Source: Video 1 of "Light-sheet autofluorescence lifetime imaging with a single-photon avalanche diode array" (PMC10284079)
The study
The authors build a light-sheet microscope with a time-resolved single-photon (SPAD) camera to image the lifetime of NAD(P)H, a naturally fluorescent metabolic co-factor, and test it on cultured cells and zebrafish larvae.

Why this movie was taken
It tests the system with a metabolic perturbation. Live, unlabelled PANC-1 human pancreatic cancer cells in medium with 2% agarose receive 1 mM sodium cyanide, which inhibits electron transport chain complex IV. Rows: NAD(P)H intensity (grey); mean lifetime τm (colour, 0 to just over 2 ns); free NAD(P)H fraction α1 (colour, 0–100%). Free NAD(P)H has a short lifetime, protein-bound a long one. Columns: SPAD only; SPAD upscaled with the sharper sCMOS intensity image. SPAD integration 10 s, one image every 3 min; clock 0 to 18 min (whether 0 is just before or at cyanide addition is not stated). Scale bar 30 µm. Dead SPAD pixels and streaks from light-sheet shadowing are artefacts.

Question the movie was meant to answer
Do NAD(P)H intensity, mean lifetime and free fraction change over time after cyanide, and if so how and when?

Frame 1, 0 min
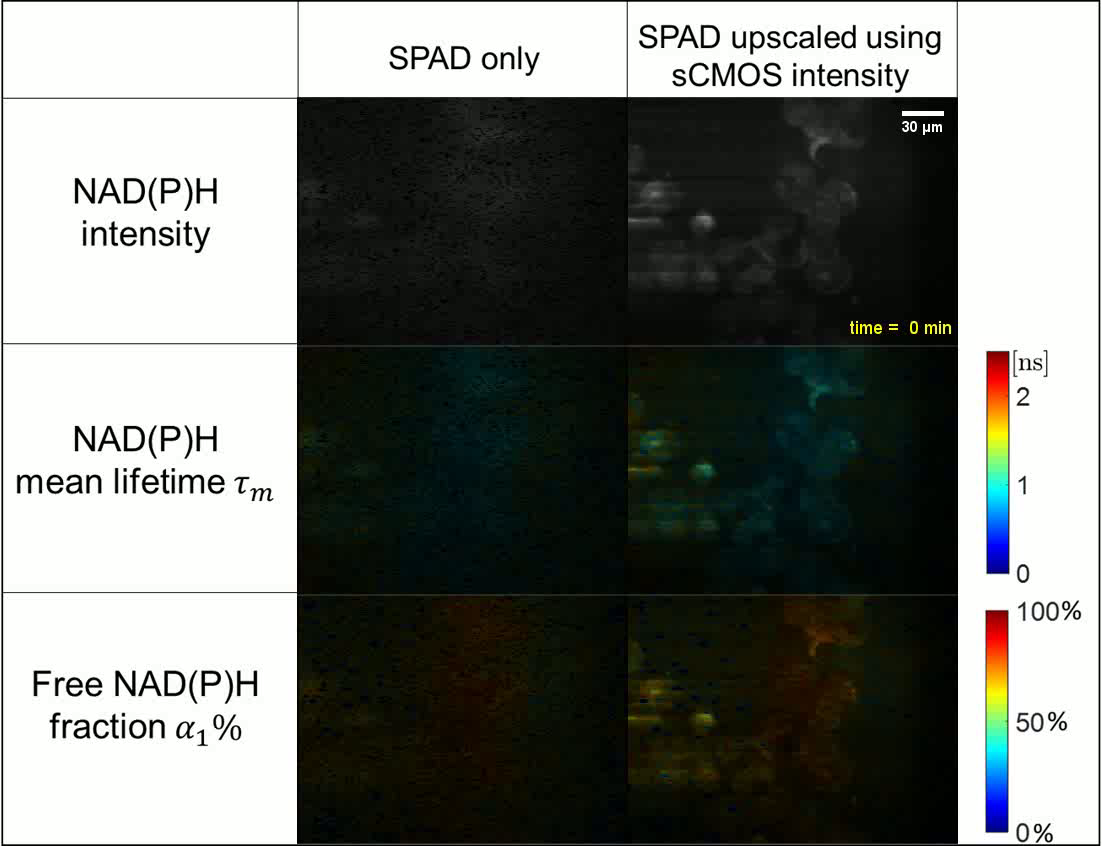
These PANC-1 cells report on their own metabolism through NAD(P)H, which fluoresces only in its reduced form. Glycolysis and cytosolic dehydrogenases reduce NAD⁺ in the cytosol, and the TCA cycle does so in mitochondria. Complex I then reoxidises mitochondrial NADH, passing electrons down the chain to complex IV and oxygen. Cyanide binds the haem a3–CuB centre of complex IV, so electrons should back up, NADH should accumulate and intensity should rise. If the added NADH outruns its protein-binding sites, the free fraction should climb and mean lifetime fall. NADPH shares this signal but is less directly tied to respiration.

At clock 0 the NAD(P)H pool is dim. Rounded cells sit in a cluster, with a few more isolated cells beside it that look brighter in the sharper view. The cluster reads roughly 1 ns with about 70–80% free NAD(P)H, a mostly free pool that would fit a glycolytic cancer line. The isolated cells read longer, near 1.3 ns, with a free fraction nearer 60%, perhaps because they hold more bound cofactor, though few photons and background light could also shift these fits. This is the low-signal reference for what follows, but it cannot be called untreated because cyanide timing is unstated.

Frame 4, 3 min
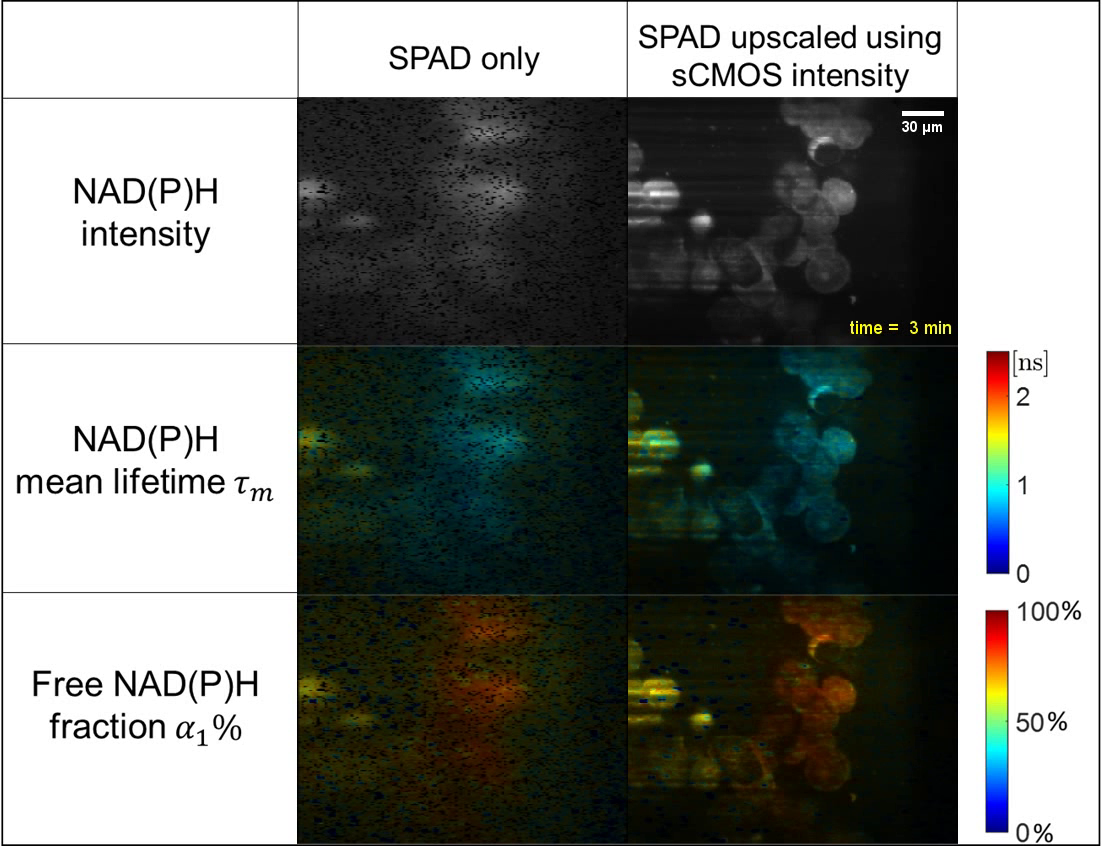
The cells' reduced NAD(P)H pool appears to be growing. Within one 3 min step the SPAD signal rises more than twofold on the display scale in both the cluster and the isolated cells, while the cells roughly hold their positions and rounded outlines. This fits cyanide blocking complex IV: electrons back up to complex I, which stops reoxidising NADH while dehydrogenases keep making it. Cyanide is mostly HCN at physiological pH, small and uncharged enough to cross agarose and membranes quickly, so a response within minutes is plausible. The surroundings also brighten about 1.7-fold in the SPAD data, though little in the sharper view, so scattered cell light or a change in illumination could contribute to this particular step.

The pool's composition has not clearly followed. The cluster still reads near 1 ns and about 70–80% free. A shift of about one percentage point toward free cofactor is no larger than the fading influence of background on the dim first image could produce. Free and bound NAD(P)H probably rose roughly together, perhaps because mitochondrial proteins bind part of the new NADH. The isolated cells remain distinct, with a longer lifetime and about 60–65% free. They may be metabolically different or damaged, or contain another fluorophore.

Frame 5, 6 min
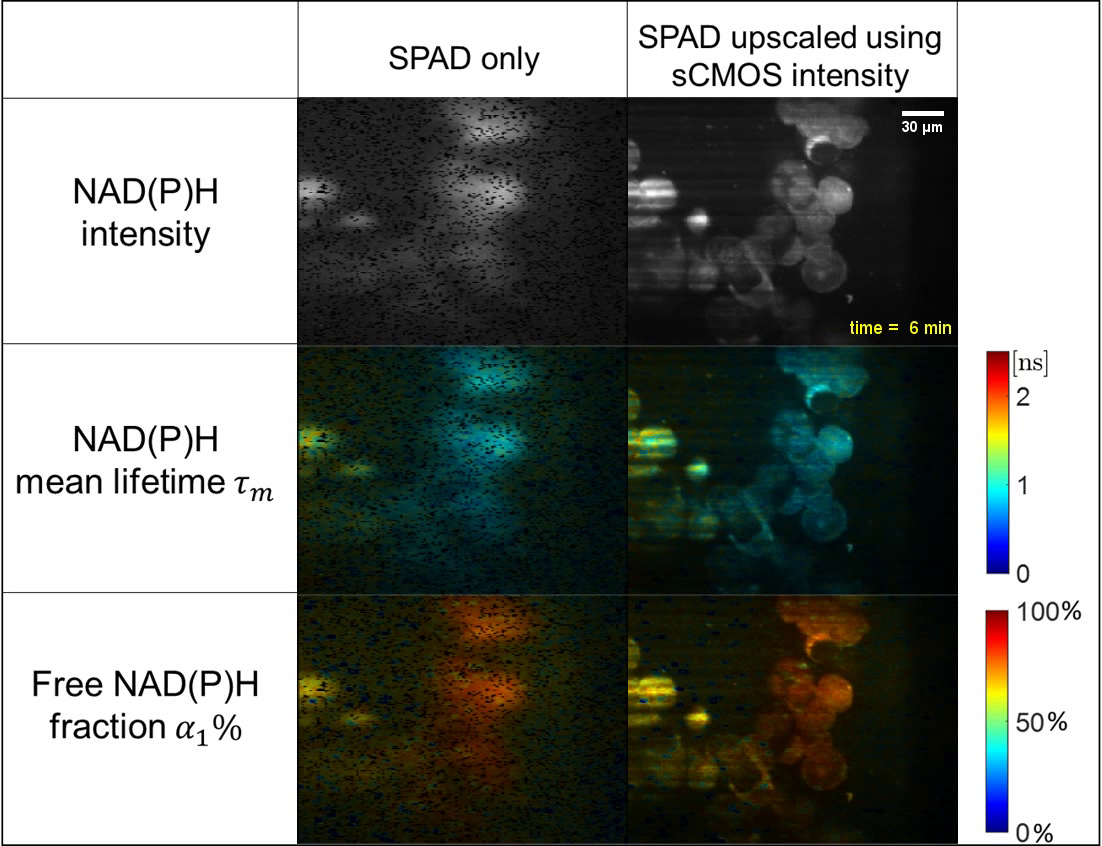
The cluster's reduced NAD(P)H pool keeps growing. Its SPAD signal above background rises by about half, and the sharper sCMOS-based view agrees with a rise of roughly 20–30% in most cluster cells. The surroundings do not brighten at all over this step, so a general increase in illumination or background does not explain it. The isolated cells rise too, by about a quarter to a third in SPAD. Continued accumulation fits NADH production still outpacing reoxidation behind blocked complex IV. The cells drift together by about 3 µm, so a changed optical section could still contribute.

Composition still lags behind amount. The cluster stays near 1 ns and about 75–80% free, with no clear fall in lifetime or rise in free fraction. The bound pool has probably grown roughly in step with the free pool, or any shift is too small to resolve here. The isolated cells keep their longer lifetime and lower free fraction, so the two populations remain distinct. Outlines are intact, with no visible swelling or blebbing.

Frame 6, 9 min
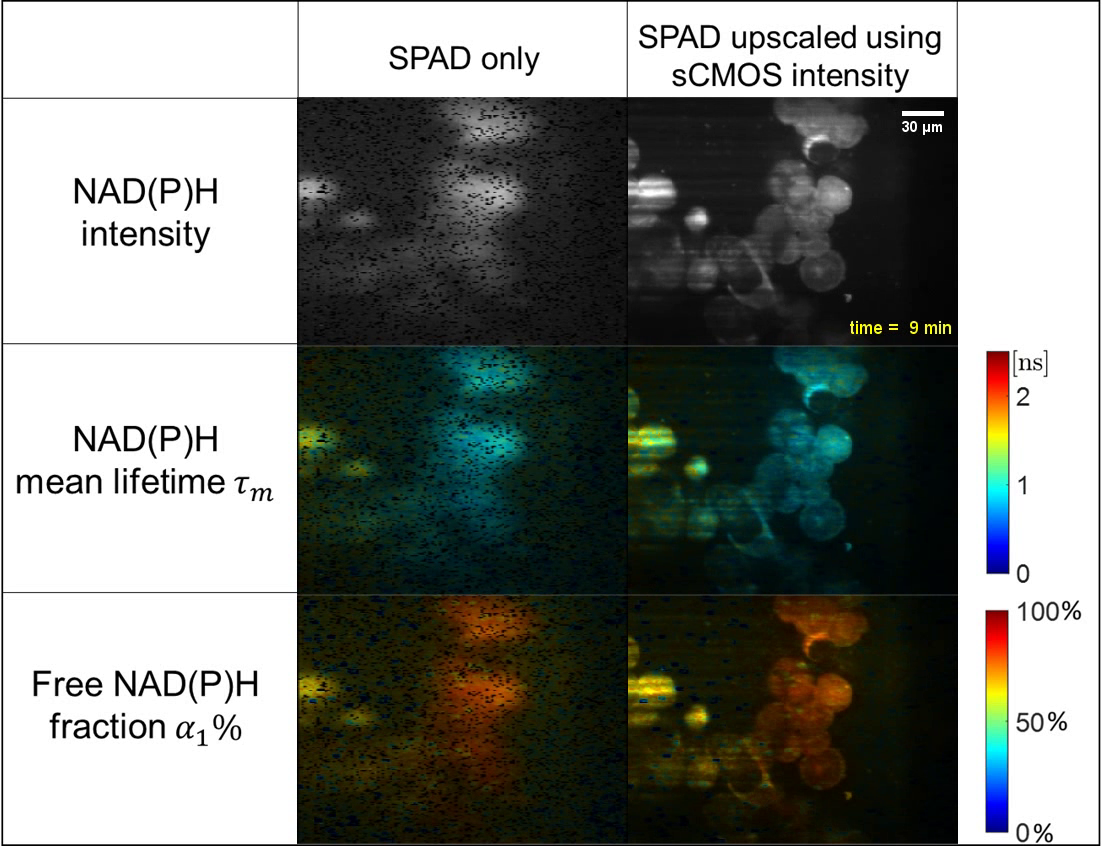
The cluster's NAD(P)H pool is still growing, but more slowly. SPAD intensity above background rises only about 15% over this interval, against about half in the step before, and the isolated cells gain 5–8%. The sCMOS-based view also brightens modestly, and several of the dimmer cluster cells look fuller. The cells have again shifted slightly, so part of this could be a change in focal plane.

Slowing is what a respiratory block would predict. As the NADH/NAD⁺ ratio climbs, NADH inhibits pyruvate dehydrogenase and TCA-cycle dehydrogenases, while lactate dehydrogenase can still recycle cytosolic NADH. Neither brake is visible here, and one small step does not show that the pool has reached a steady state.

The cluster remains near 1 ns and about 75–80% free, so there is still no resolvable shift toward free cofactor. The isolated cells also keep their longer lifetime and lower free fraction. Cell outlines stay intact, so the cells show no obvious structural damage.

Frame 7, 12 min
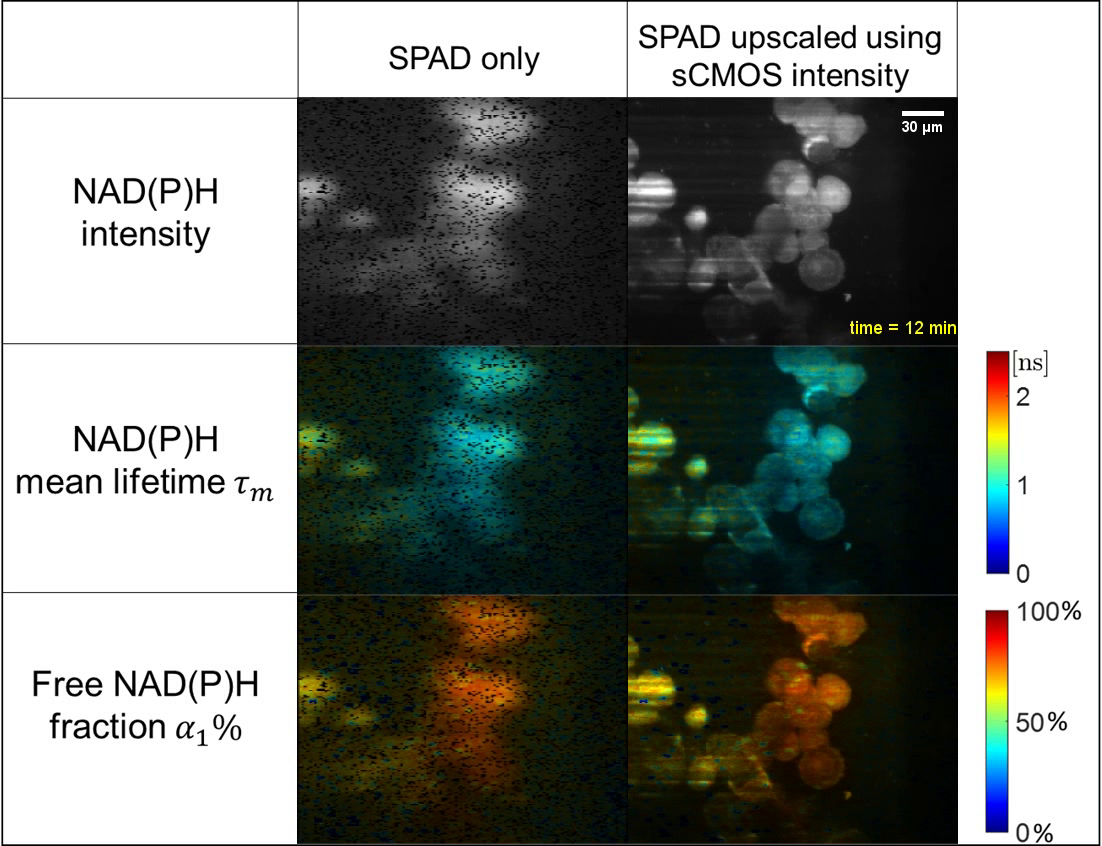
The cluster's NAD(P)H pool rises faster again. Its SPAD signal above background gains about 25–30%, and most of its cells brighten in the sCMOS-based view. The isolated cells join in, gaining nearly 20% in SPAD but only about 5% in the sharper view. The surroundings stay flat, which argues against a general increase in background light. NADH production probably still exceeds reoxidation behind blocked complex IV. The cells have shifted slightly again, and some look fuller or sharper, so a change in optical section may contribute.

Composition does not move toward free cofactor as the simple prediction required. If anything, the cluster reads slightly longer than before, by about 0.03 ns though still near 1 ns, while its free fraction stays at about 75%, within a point of its previous value. If real, this could mean that much of the extra NADH is binding mitochondrial dehydrogenases or inhibited complex I. The isolated cells show no such drift in lifetime. The shift is small, and a fit that depends on photon number could produce it. The cells remain rounded, without visible blebbing.

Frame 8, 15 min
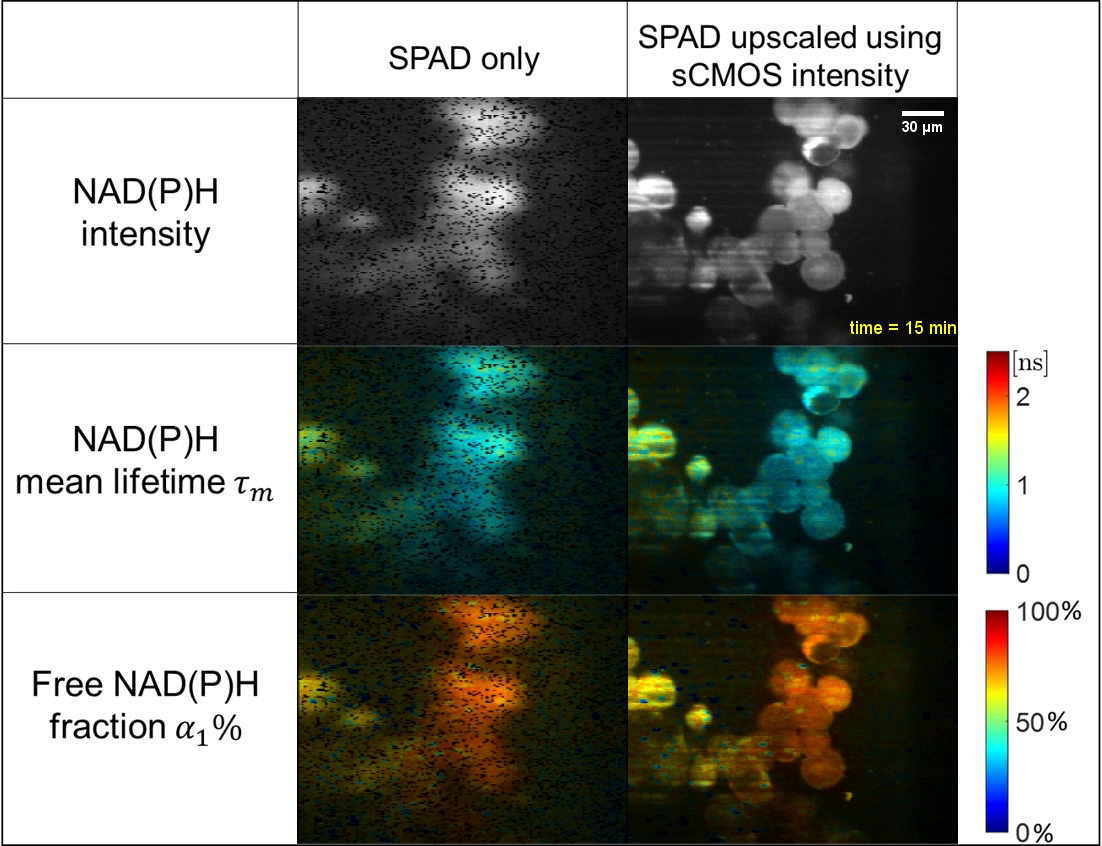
The cells' reduced NAD(P)H pool grows strongly again, with no plateau yet. The cluster gains about 20–40% in SPAD above background and 30–60% in the sCMOS-based view. The isolated cells gain about 20% in SPAD and more than that in the sharper view, so they are responding too, not just the cluster. The surroundings rise only slightly. NADH supply is probably still outrunning reoxidation, so any product inhibition or lactate dehydrogenase escape route has not balanced it. The response is uneven: the cell on the cluster's outer edge stays the brightest of its group, but dimmer neighbours gain proportionally more and narrow the gap. In the upper clump, one evenly filled cell now shows a bright rim around a centre that has not brightened. This could be cofactor-rich cytoplasm around a dimmer nucleus, but outlines and shadow streaks have also shifted, so a different optical section may explain it and some of the brightening.

The balance of free and bound cofactor holds near 1 ns and about 75% free. The slight lengthening persists without clearly growing, so it remains tentative, and there is still no shift toward free NAD(P)H. The isolated cells keep their longer lifetime. No blebbing or rupture is evident.

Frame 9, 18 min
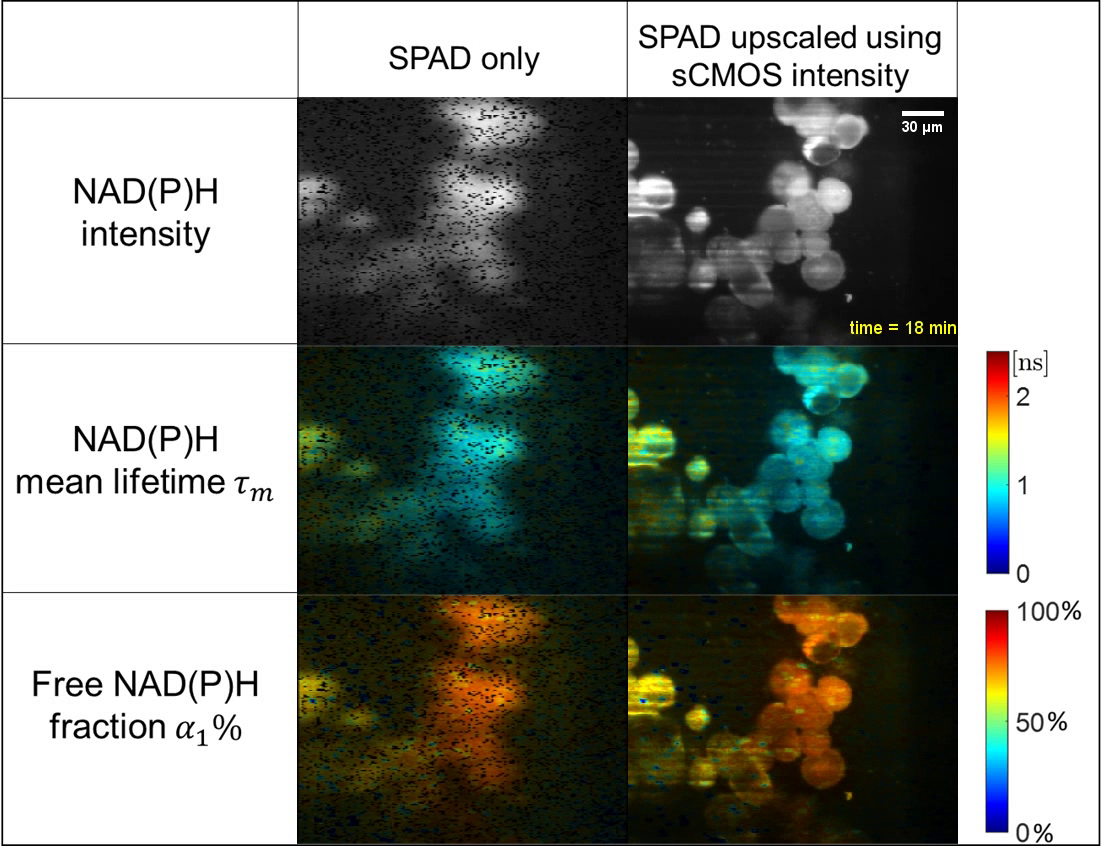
The cluster's NAD(P)H pool holds roughly steady over this interval. Its cells gain only about 2–6% in SPAD and barely move, so NADH production and reoxidation may be coming into balance. Lactate dehydrogenase recycling and product inhibition of dehydrogenases could now offset the blocked chain, but one flat step cannot establish this. The smaller isolated cell dims by about a sixth in SPAD, while the larger one holds. The cluster's pool stays well above its clock 0 level with no sign of recovery, consistent with continuing complex IV inhibition.

Composition remains near 1 ns and about 75% free. The lengthening first seen at 12 min has held but not grown; since 3 min it amounts to only about 0.06 ns. A shrinking background share would not produce it, because the surroundings read longer than most of the cluster, but a fit that shifts with photon number still could. Thus the visible response is mainly more reduced cofactor, with no net rise in free fraction beyond about a point. By comparison, cyanide raised the free contribution by about 3.5 points in Caco-2 cysts (PMC5304149) and shifted MCF7 cells toward free NAD(P)H (PMC10342207). The isolated cells keep their longer lifetime, and cell outlines remain intact.

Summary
PANC-1 cells reduce NAD⁺ through glycolysis and mitochondrial dehydrogenases, and complex I reoxidises mitochondrial NADH. Blocking complex IV with cyanide should back electrons up to complex I, so NADH accumulates and autofluorescence rises. At 0 min, the clustered cells are dim, near 1 ns and about 70–80% free. By 3 min both cluster and isolated cells are more than twice as bright in SPAD, though their surroundings also brighten about 1.7-fold. From then on the surroundings are nearly flat while the cells keep rising: strongly by 6 min, slowly to 9 min, faster again through 12 and 15 min, then roughly steady at 18 min. Above background, the cluster's SPAD display signal grows about threefold from 3 to 18 min. The isolated cells follow a similar course but gain less, about 1.6- to 2-fold. Cluster lifetime stays near 1 ns and free fraction about 75%, so free and bound pools probably grow together. No recovery, blebbing or rupture is visible. Small drifts mean that changing optical section could contribute.

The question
The movie answers this partly. Intensity changes: NAD(P)H signal rises steeply between 0 and 6 min, slows between 6 and 9 min, rises substantially again between 9 and 15 min, and changes little by 18 min. Mean lifetime and free fraction show no clear sustained change toward free cofactor. Free fraction moves by only a point or so, from about 74% to 75–76%, and the 0 min image is too dim for a firm baseline. Cluster lifetime lengthens slightly, by about 0.06 ns between 3–6 and 15–18 min, opposite to the simple prediction and to the shift toward free NAD(P)H reported for cyanide in MCF7 cells (PMC10342207) and Caco-2 cysts (PMC5304149). It is consistent across most of the cluster and absent from the isolated cells, but a photon-dependent fit error could cause it. Cyanide probably drives the intensity rise, but uncertain addition time, the absence of an untreated control, the early background brightening and drift prevent firm attribution.

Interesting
1. The isolated cells keep a longer lifetime (about 1.3 ns) and lower free fraction (60–65%), and they brighten with the cluster but by less. They may be damaged, respire less, or contain lipofuscin-like fluorophores. The difference is fairly certain, its cause is not. Viability and mitochondrial-potential dyes plus emission spectra would help.

2. Cluster cells are unequally bright, with an outer cell leading its group from 3 min onward, while dimmer neighbours partly catch up by 15 min. Mitochondrial content or cyanide access could differ, but illumination and focus make this uncertain. Z-stacks with mitochondrial labelling, comparing cyanide with rotenone and vehicle, would test it.

3. Internal patterns change differently from cell to cell. Some dim cluster cells fill in between 6 and 15 min, yet one upper cell goes from evenly filled to bright-rimmed at 15 min, and another keeps its dark interior. NADH could be rising unequally in cytosol, nucleus and mitochondria, which could also blunt any lifetime signature. This is speculative, since a shifted section would look similar. Drift-corrected volumes with nuclear and mitochondrial markers, or compartment-targeted NADH sensors, could distinguish these.

